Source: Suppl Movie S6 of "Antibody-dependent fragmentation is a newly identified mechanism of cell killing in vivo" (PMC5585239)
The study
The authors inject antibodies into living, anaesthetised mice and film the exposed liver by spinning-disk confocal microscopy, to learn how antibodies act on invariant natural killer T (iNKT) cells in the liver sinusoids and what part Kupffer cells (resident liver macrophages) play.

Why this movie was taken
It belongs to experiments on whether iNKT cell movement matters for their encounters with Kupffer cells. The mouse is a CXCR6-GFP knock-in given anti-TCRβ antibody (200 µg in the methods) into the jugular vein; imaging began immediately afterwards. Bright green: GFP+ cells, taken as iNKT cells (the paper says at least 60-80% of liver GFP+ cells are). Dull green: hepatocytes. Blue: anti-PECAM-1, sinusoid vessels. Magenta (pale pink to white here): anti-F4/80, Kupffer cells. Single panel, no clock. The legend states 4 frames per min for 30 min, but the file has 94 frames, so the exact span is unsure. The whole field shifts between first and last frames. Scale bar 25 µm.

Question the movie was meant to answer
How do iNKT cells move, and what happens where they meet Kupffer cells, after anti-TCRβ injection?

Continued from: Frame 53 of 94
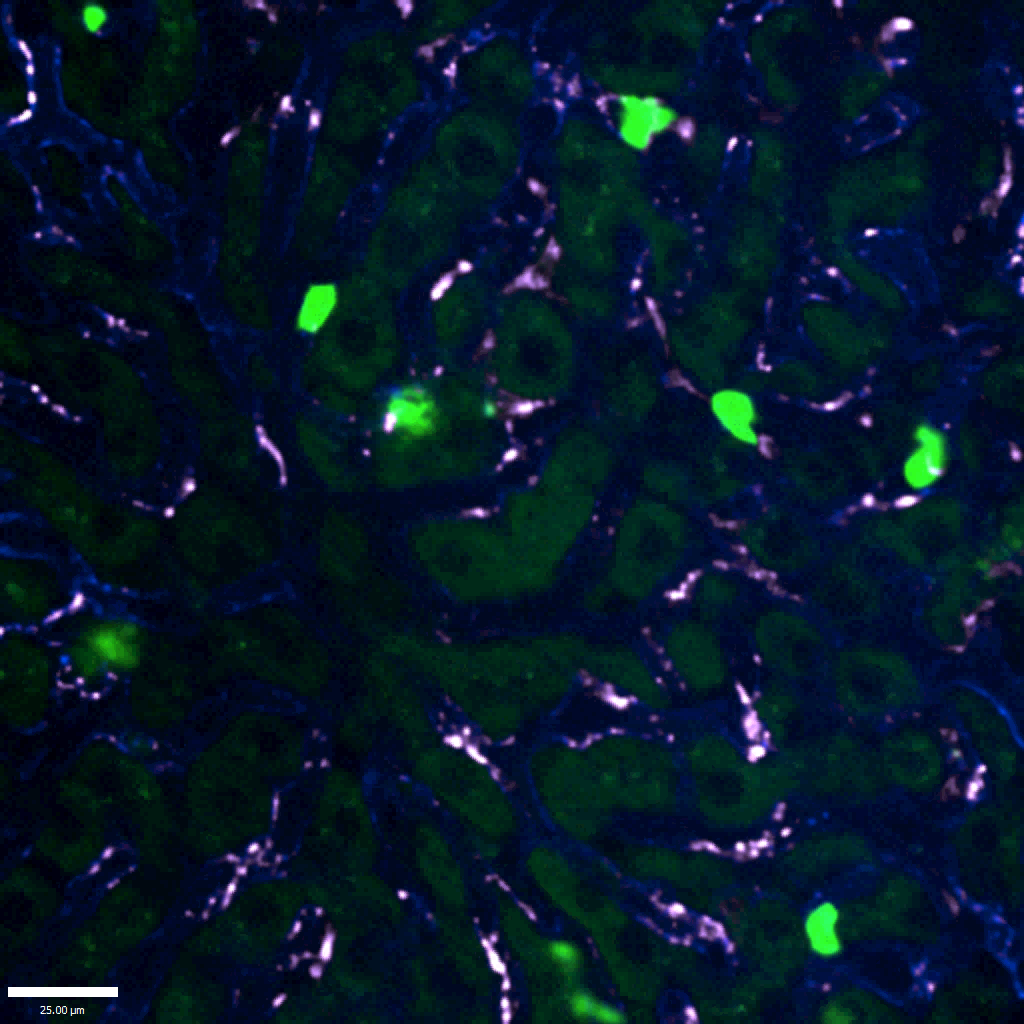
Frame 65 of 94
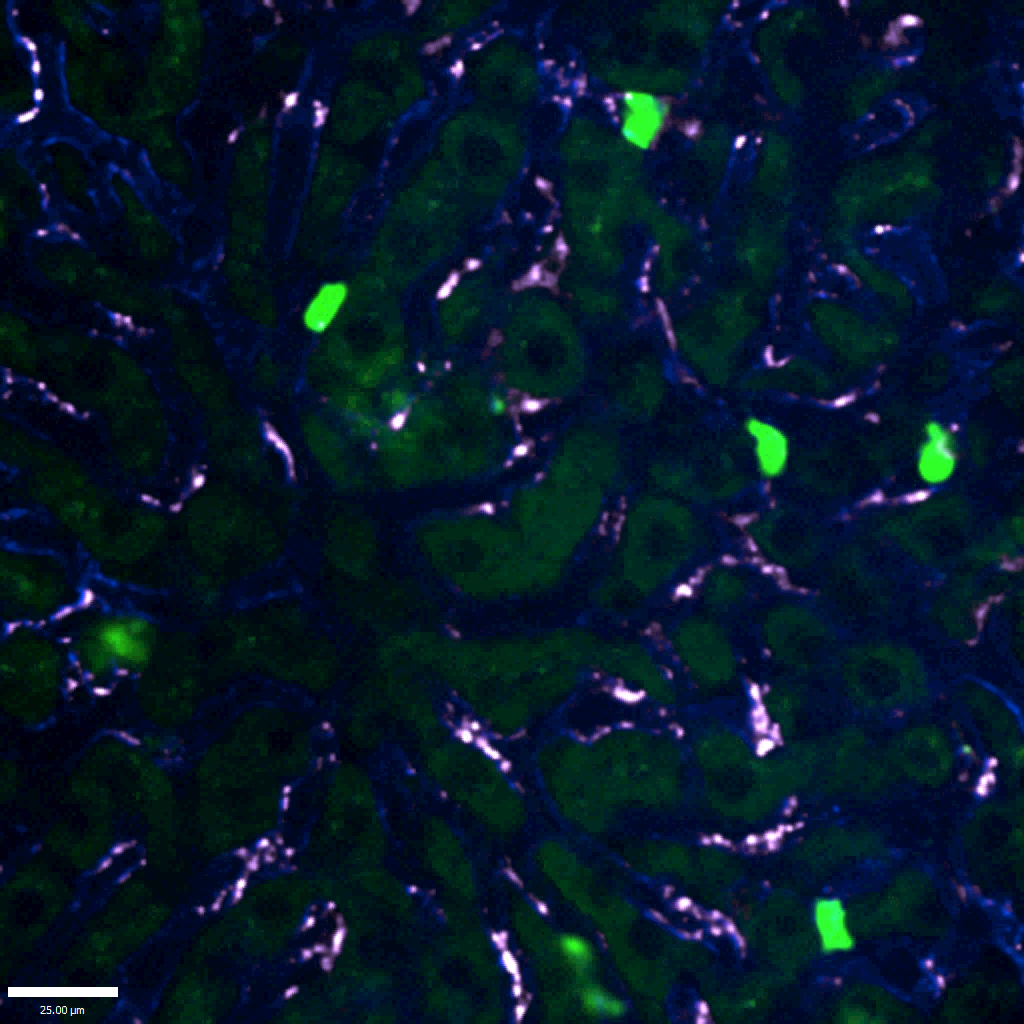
The central lymphocyte, anchored until now, begins to crawl, so its arrest was reversible. It broadens beside its F4/80+ fragment, stretches, then draws its rear clear of the Kupffer cell process behind it and advances onto or past the fragment as a teardrop with a trailing tail. Discounting drift, it moves about 10 µm in three minutes at the legend's rate, slow enough to suggest regained traction rather than flow. Front and rear both advance, the rear in a late burst, as expected when a crawling cell releases its back adhesion.

The motile lymphocyte fades beside its F4/80+ fragment into faint, mottled signal over the adjacent hepatocytes. Since neighbours stay sharp, it has probably crawled out of the focal plane again, with its light scattered by tissue; fragmentation is possible. The upper-edge newcomer also disappears, by leaving the field or changing depth.

The elongated cell and the two other Kupffer-bound cells only reshape in place, so arrest remains unequal and Kupffer contact alone does not predict it.

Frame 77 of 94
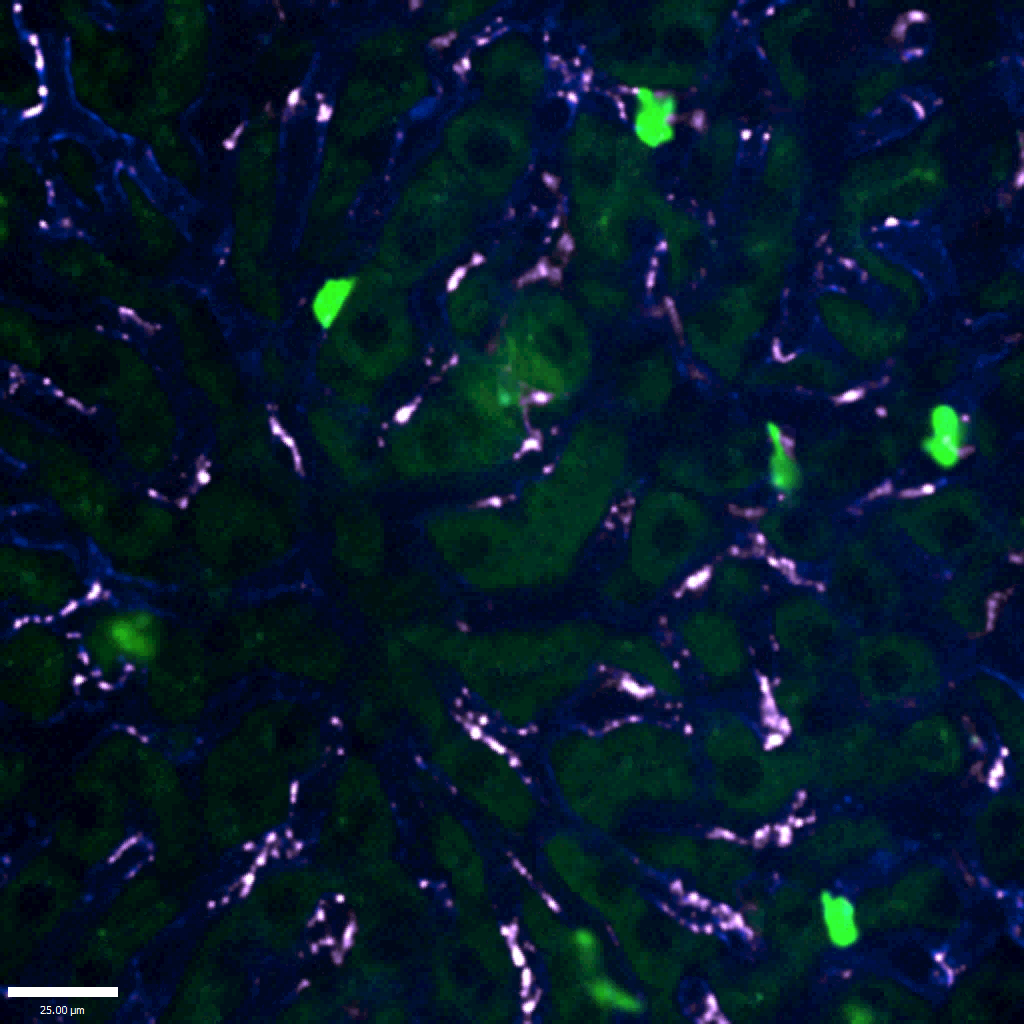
The central lymphocyte continues its escape from arrest, but now dives out of the focal plane. Its body narrows, dims and blurs first while the tail stays sharp beside the F4/80+ fragment, so the cell is probably tilting down along the sinusoid with its rear still attached. Leakage of soluble GFP should have dimmed body and tail together. Its body advances about 6 µm beyond tissue drift.

The motile lymphocyte is probably still crawling at another depth: its diffuse glow shifts roughly 25-30 µm across adjacent hepatocytes in three minutes at the legend's rate, making the fragmentation I considered less likely.

The lymphocyte farthest from the central zone enlarges its distal lobe until a waist separates two similar lobes, as if cytoplasm were flowing forward, yet it shifts only 2-3 µm. It may be starting to crawl but held at its base. The elongated and upper Kupffer-bound cells only reshape, so release remains selective.

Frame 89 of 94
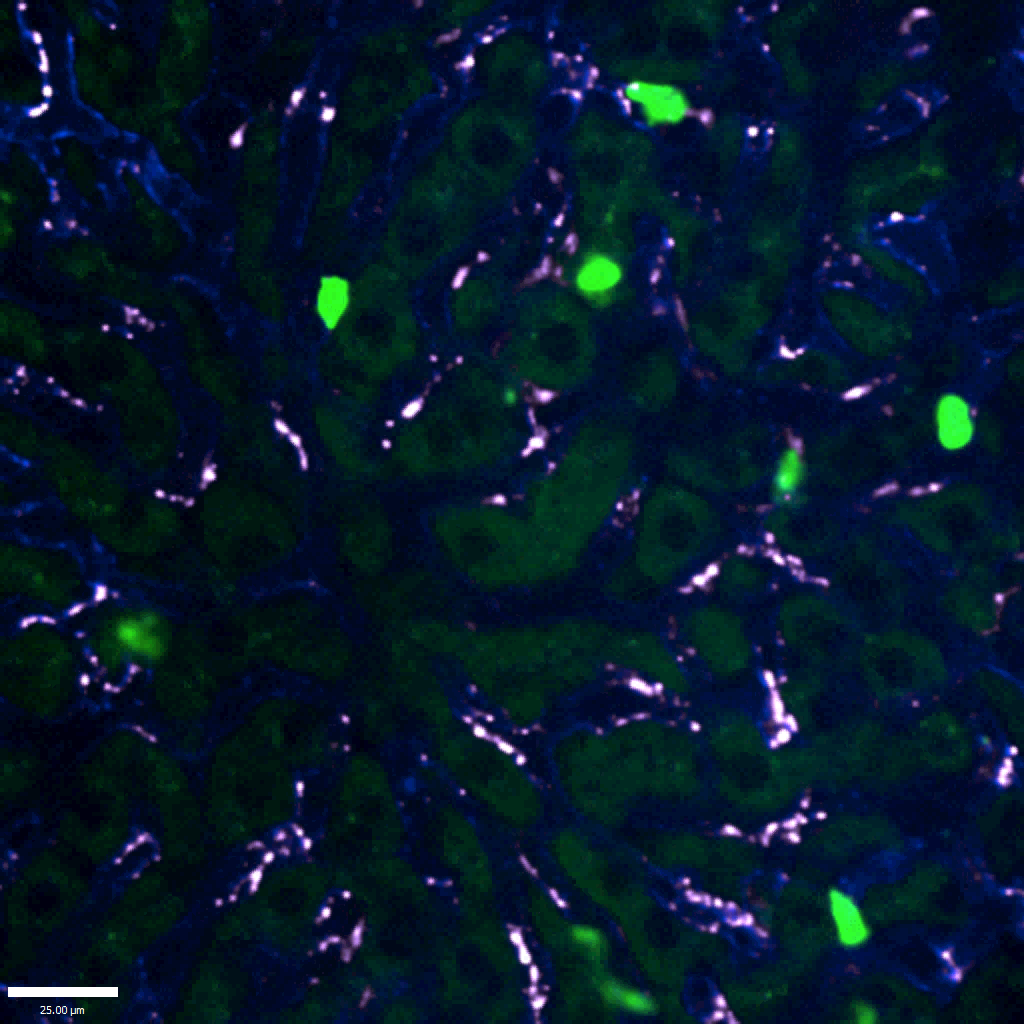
The motile lymphocyte has crawled back into focus beside another F4/80+ cell. Its diffuse glow creeps across the hepatocytes for about half the interval, then condenses into a sharp, bright oval, with roughly 25 µm covered in three minutes at the legend's rate. If this is the same cell, as the near-continuous path suggests, its intact GFP argues strongly against fragmentation. A small speck in the GFP channel stays beside a Kupffer cell along its route, but it was there before the lymphocyte first came near, so this cell did not shed it; it may be an autofluorescent granule or older debris.

The central lymphocyte's escape stalls: it dims further, then brightens with its tail pulled in, having gained almost no ground beyond drift and remaining next to its F4/80+ fragment. The lymphocyte farthest from the central zone draws its base into the distal lobe and becomes a smooth oval, only about 3 µm on. The upper cell flattens along its Kupffer cell process. These cells remodel their cortex, but only one sustains migration, so the antibody's restraint, if that is the cause, remains uneven.

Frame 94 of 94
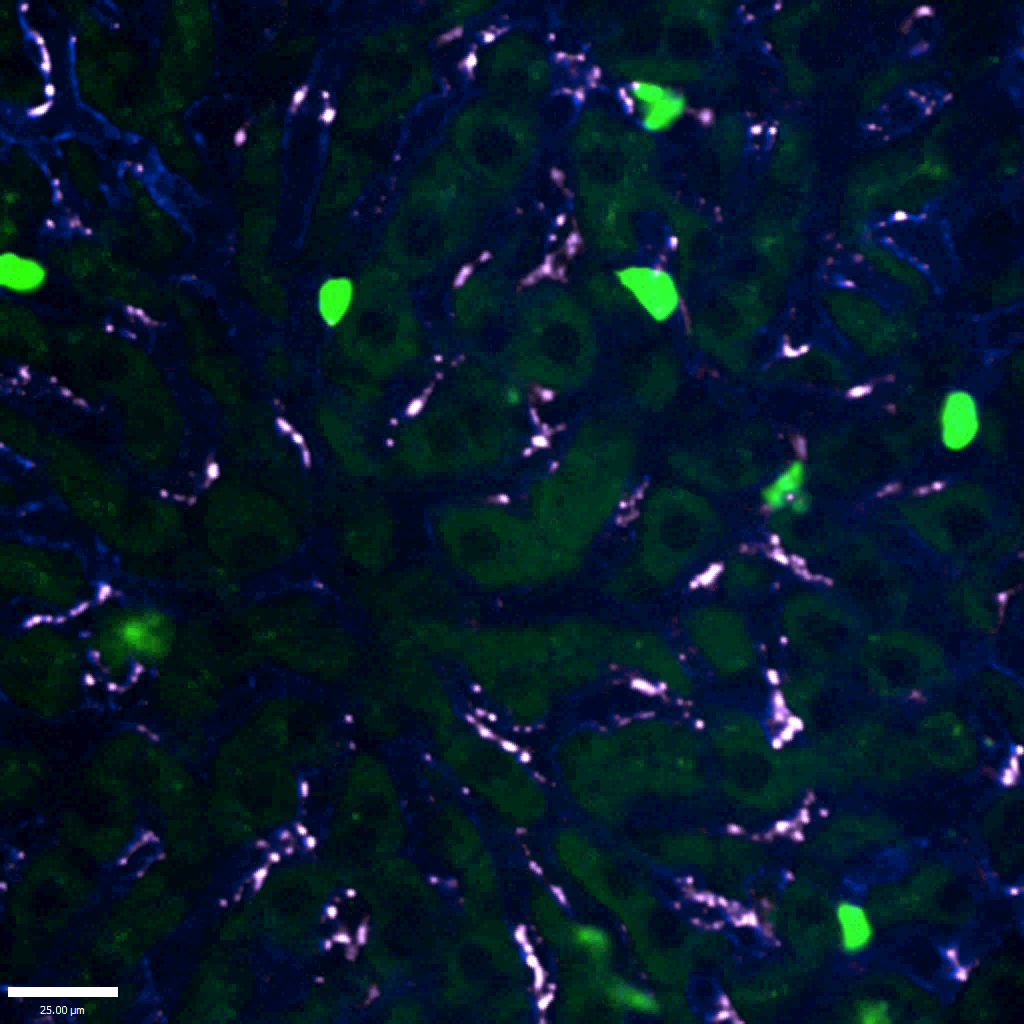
The motile lymphocyte crawls on from one Kupffer cell to the next, so its latest contact was transient too. It leaves the F4/80+ cell where it had regained focus, changes from an oval into a wedge with a pointed rear, and reaches a thin F4/80+ process about 12 µm away in 75 seconds at the legend's rate. This polarised shape and stepwise advance fit traction along the sinusoid wall.

A second GFP+ cell enters at the edge opposite the far lymphocyte. Its front advances roughly 9 µm beyond tissue drift, so it is probably crawling as well.

The central lymphocyte becomes lobed and creeps about 3 µm from its F4/80+ fragment, while the upper Kupffer-bound cell becomes notched and the far one stays a smooth oval. To the end, then, anchored and crawling cells coexist, and no Kupffer cell is seen to engulf a lymphocyte. In the paper's isotype-antibody movie most tracked cells crawl far more, about 14 µm in three minutes against about 2 µm here, so anti-TCRβ probably does restrain most cells. Whether TCR signalling or Fc engagement does so is not shown, and Kupffer contact alone does not ensure arrest.

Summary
GFP+ lymphocytes, mostly iNKT cells, share the liver sinusoids with branched F4/80+ Kupffer cells. In other work, untreated iNKT cells patrol these channels by crawling and stop when activated (PMC7527534). Here most were already nearly stationary by about 1.5 min (frame 7; times use 4 frames per min, giving about 23 min in all).

These cells kept remodelling their cortex, extending and retracting lobes and tails without travelling far. At least one lymphocyte, probably the same throughout, kept crawling. Blurred at the start, it had rounded the central lymphocyte by 5 min (frame 21), paused in a Kupffer cell crook at about 10 min (frames 38-41), left by 13 min (frame 53), changed depth, and reached further F4/80+ processes by 22-23 min.

The anchored central lymphocyte began crawling at about 13-16 min, then slowed near F4/80+ fragments, ending about 20 µm away. The lymphocyte farthest from the central zone stretched repeatedly and shifted about 12 µm in all. The elongated cell moved 1-2 µm. TCR crosslinking and Fc-receptor binding could both restrain cells, but neither is visible here.

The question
Most GFP+ cells were arrested or slow, while at least one crawled in stops and starts at about 9 µm/min when in view (frames 32-61). Meetings with Kupffer cells had unequal outcomes. The upper cell stayed attached throughout (frames 1-94), the central cell held and then crept away (1-53, then 53-94), and the motile cell made only passing contacts (21-35, 38-53, 89-94). The elongated cell stayed put without obvious Kupffer contact, so contact is neither necessary nor sufficient for arrest. No lymphocyte was seen to be fragmented or engulfed.

Companion movies support an antibody effect. The median three-minute displacement was about 2 µm here, 14 µm with isotype antibody and 22 µm in untreated liver. Pauses also occur in the controls: two touching cells in the isotype movie lingered for about 6 min before crawling apart. With few cells, one field per condition, uncertain GFP identity, one focal plane and no pre-injection sequence, the comparison makes arrest by anti-TCRβ likely but does not prove it.

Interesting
1. Arrested lymphocytes kept protruding, most clearly the central and far cells (frames 12-94). Their actin may remain active while adhesion or traction limits travel. I am confident of the shape changes, but not of the mechanism. Test with an F-actin reporter, integrin or Fc-receptor blockade, and Fab versus whole antibody.

2. A small speck in the GFP channel sits beside a Kupffer cell at nearly the same tissue position from about frame 10 to 94. It was there before the motile lymphocyte reached those branches, so that cell did not shed it. It outlasts the fading F4/80 signal, and similar fixed specks occur in the untreated movie, so autofluorescence or older debris is more likely than antibody-driven nibbling. Test with spectral imaging and a lysosome label.

3. Lymphocytes presumably coated with antibody touched Kupffer cells for many minutes without being engulfed, whereas anti-CD20-coated B cells were arrested and swallowed by Kupffer cells within minutes, with depletion depending on Fc receptors (PMC5048169). Antibody class, density on the cell or loss of the TCR from the surface could explain the difference; that is a guess. Test with Fc variants and Fc-receptor-deficient mice. The apparent breaking up of F4/80+ processes over the movie is not evidence of a Kupffer cell response, because F4/80 fades similarly in the isotype movie, probably by bleaching or uptake of the label.

